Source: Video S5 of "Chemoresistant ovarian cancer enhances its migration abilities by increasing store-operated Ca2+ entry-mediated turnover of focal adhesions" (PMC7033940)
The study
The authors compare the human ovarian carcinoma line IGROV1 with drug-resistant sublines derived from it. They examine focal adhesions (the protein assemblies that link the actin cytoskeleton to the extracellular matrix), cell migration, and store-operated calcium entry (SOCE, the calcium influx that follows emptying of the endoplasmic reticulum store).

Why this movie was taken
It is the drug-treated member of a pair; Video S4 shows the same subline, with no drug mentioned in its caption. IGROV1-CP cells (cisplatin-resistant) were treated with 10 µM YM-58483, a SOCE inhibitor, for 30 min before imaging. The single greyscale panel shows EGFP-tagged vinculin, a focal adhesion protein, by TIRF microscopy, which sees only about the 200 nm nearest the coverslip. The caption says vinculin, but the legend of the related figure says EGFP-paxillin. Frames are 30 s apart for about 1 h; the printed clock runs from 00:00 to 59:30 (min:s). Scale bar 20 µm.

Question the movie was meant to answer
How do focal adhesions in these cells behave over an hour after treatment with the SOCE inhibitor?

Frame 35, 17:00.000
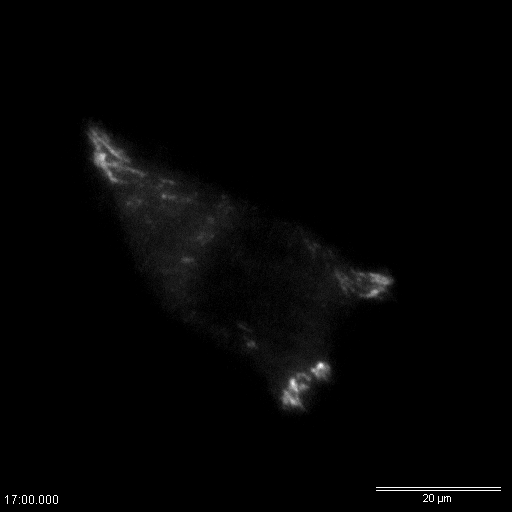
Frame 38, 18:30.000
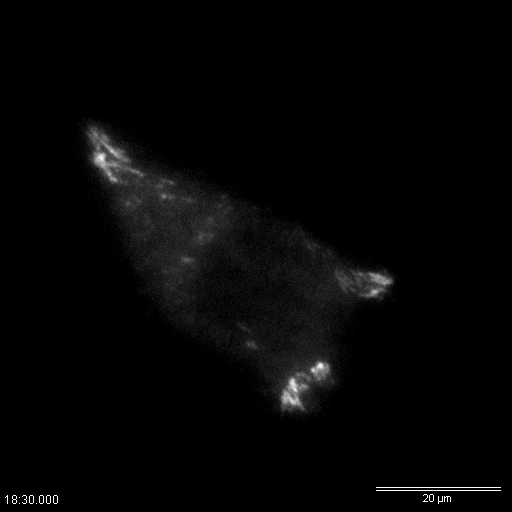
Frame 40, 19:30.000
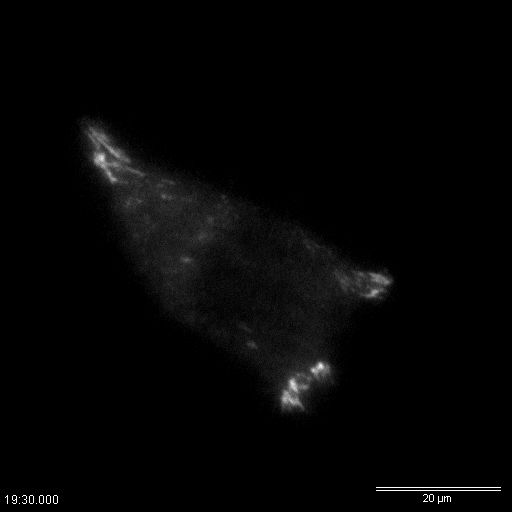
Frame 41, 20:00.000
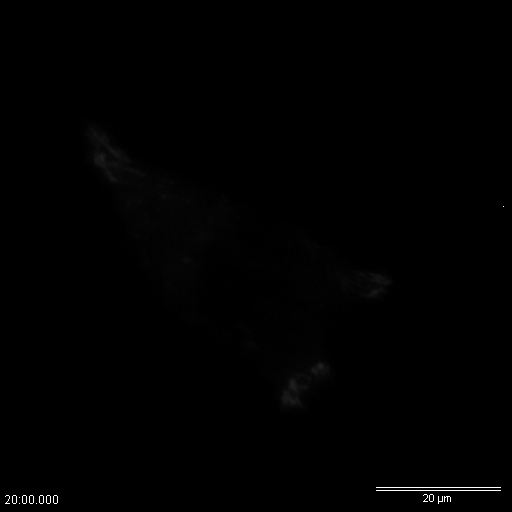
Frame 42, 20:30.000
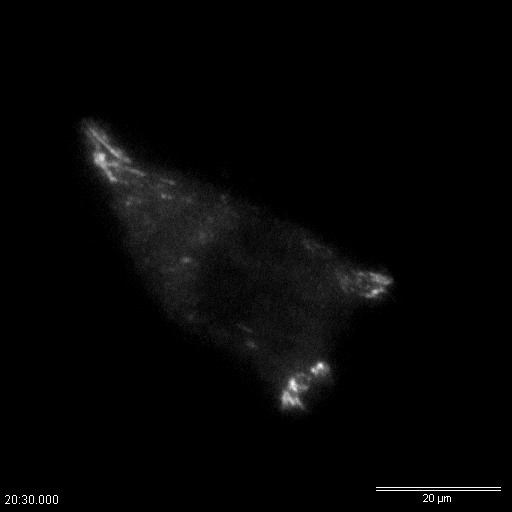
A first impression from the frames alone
Corner adhesions lose most of their reporter, yet corners and concave edge do not retract or relax. Seen: from about 20:00 the corner adhesions lose signal and later fragment (the notes put the longer arm's main streaks near a fifth of their peak). The three-cornered outline and the concave edge nevertheless look much the same from about 17:00 to 59:30. Established: concave edges between fixed points reflect a balance of contractile and line tension against anchorage, and vinculin and paxillin recruitment often follows tension. Inference: if anchorage alone failed, the corners should slip inward; if tension alone fell, the arc should flatten. Neither is obvious, so the two may fall together, or a small remaining or unlabelled adhesion pool may carry the load. This gives a way to separate the explanations left open in the summary.

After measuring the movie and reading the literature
Adhesions fade but the cell's corners hold
In one drug-treated cancer cell the bright attachment sites at all three corners lost more than half of their labelled protein over about 40 minutes, yet two corners moved slightly outward, the third slipped only slightly and late, and the curved edge between two of them did not flatten, although nobody has yet tested whether the drug is the reason.

A cell pulled taut between corners should slip inward if its anchors fail, and its concave edge should flatten if its tension fails. In this one treated cell, all 3 corners lost over half of their adhesion reporter and the edge did not flatten. Two of 3 corners advanced; the short arm held until the last minutes, then slipped inward about 0.8-1.1 um.

What could not be tested comes first. There is one treated cell, no force or actin data, and no bleaching control. The cause, including any role for the drug, is untested.

Each frame is stretched to its own maximum. I recovered the stretch from histogram gaps and photon noise, and used within-frame ratios that need no correction. Frame 34 to 117, corner signal over cytoplasm fell to 0.24, 0.27 and 0.45, with cytoplasm at 0.97 and total at 0.64. Streaks broke into spots. The signal had first risen, so this is a fall from a peak. Outline overlap stayed 0.89-0.94. The concave edge crept inward 1.0-1.6 um and became at most slightly deeper.

Other movies make the steadiness less ordinary than I first thought. Of 8 untreated corners in S2 and S3 whose signal fell to 0.20-0.45 of peak, 7 pulled in by about 5-26 px and 1 held; in the treated cell none of 3 pulled in by as much as 2 px (median) over that range. These corners come from three cells and are not independent, and one of the untreated cells is another subline. S4, the proper partner, never lost enough to test. Some S2 pull-in may be lobes leaving the TIRF layer. The short treated arm does follow its own adhesion signal after detrending (0.60).

The most likely reading is that residual and small new adhesions keep the anchors, in line with the strong traction attributed to nascent adhesions. But untreated corners with similar residual fractions moved, so residual amount alone is not enough. A joint fall in tension and anchorage remains open: arc radius depends on a tension ratio, so shape cannot show a proportional fall. Selective bleaching of long-bound reporter would also dim corners without moving them.

The paper plots only pooled assembly and disassembly rates for this experiment (Fig. 4d-e). The nearest opened work, on concave arcs kept without myosin IIA, makes shape retention a known kind of result. New here is one followed cell. Vehicle and drug cells at low light, with traction force and a second marker, would decide.

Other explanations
(1) Anchorage and tension fall together (first reader): about 25%. For: streaks fade with tips steady or outward; the 3 of 3 versus 1 of 8 contrast fits lower pull in this cell. Against: edge crept inward and did not flatten; but arc radius is line over surface tension, so a proportional fall is invisible. Needs traction force: not runnable.
(2) Selective bleaching of stably bound reporter: about 15% as main cause, probably a contributor. For: total falls 36%; about 40% of paxillin/vinculin stays bound over half an hour (PMC6639384, abstract). It would also explain why untreated loss goes with pull-in and this loss does not. Against: streaks change shape unequally and new spots appear; cytoplasm 0.97. Needs a low-light control: not runnable.
(3) TIRF depth or footprint change: about 10%. For: the footprint filled in early, and in S2 whole lobes brighten and dim within minutes, so some untreated 'pull-in' may be lift-off or a dim tip falling below threshold rather than true retraction. Against, in the main movie: cytoplasm stays flat after frame 34 while corners fall.
(4) Display scaling: excluded as cause by within-frame ratios.
A drug effect is not a separate explanation here: with 1 treated cell it cannot be told from cell-to-cell variation, shape or expression level.

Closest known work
Nearest opened: PMC8391736. Same: U2OS cells keep concave arcs on micropatterns even without myosin IIA; mature adhesions are lost on uniform coating; arc radius reports a tension ratio. Differs: knockouts, static shapes, no loss followed in one cell.
PMC2684528 (opened). Same: small nascent adhesions held to anchor edges more strongly than large ones. Differs: Nudel knockdown, no calcium inhibitor.
PMC7159923 (opened). Same drug (BTP2 = YM-58483) and paxillin reporter; calcium influx drives disassembly, and disassembling adhesions sit at retracting edges. Differs: predicts more stable adhesions under drug; no corner or edge tracking.
PMC8745645 (opened; a first keyword read matched nothing). Same group: STIM1 activity changes adhesion turnover. Differs: osteosarcoma, no edge mechanics.
Abstracts only: PMC6639384, PMC12494029.
Left as new: in one treated cell, over half of corner reporter lost with 2 of 3 corners advancing and the arc retained.

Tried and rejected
My first version said untreated corners retract only when signal falls to about a tenth, and that S2 corners at 0.4-0.5 hold. A proper peak-to-trough test contradicts this: 7 of 8 pull in at 0.20-0.45. That claim is withdrawn; a check compared with an arbitrary reference frame.
Edge position versus corner signal: Spearman 0.91 but -0.02 after detrending, so it is shared slow drift only. Tip versus corner signal detrended: long 0.19, third 0.06, but short 0.60, which goes against decoupling at that corner; all 8 S2/S3 corners are positive, 0.46-0.81.
Fitting the noise constant by comb power ran to the end of its range. Hot-pixel frames 41 and 74 were matched to neighbours, so are no independent check. Whole-cell adhesion fraction across movies was too coarse. A rise in left-edge spot contrast was not found.

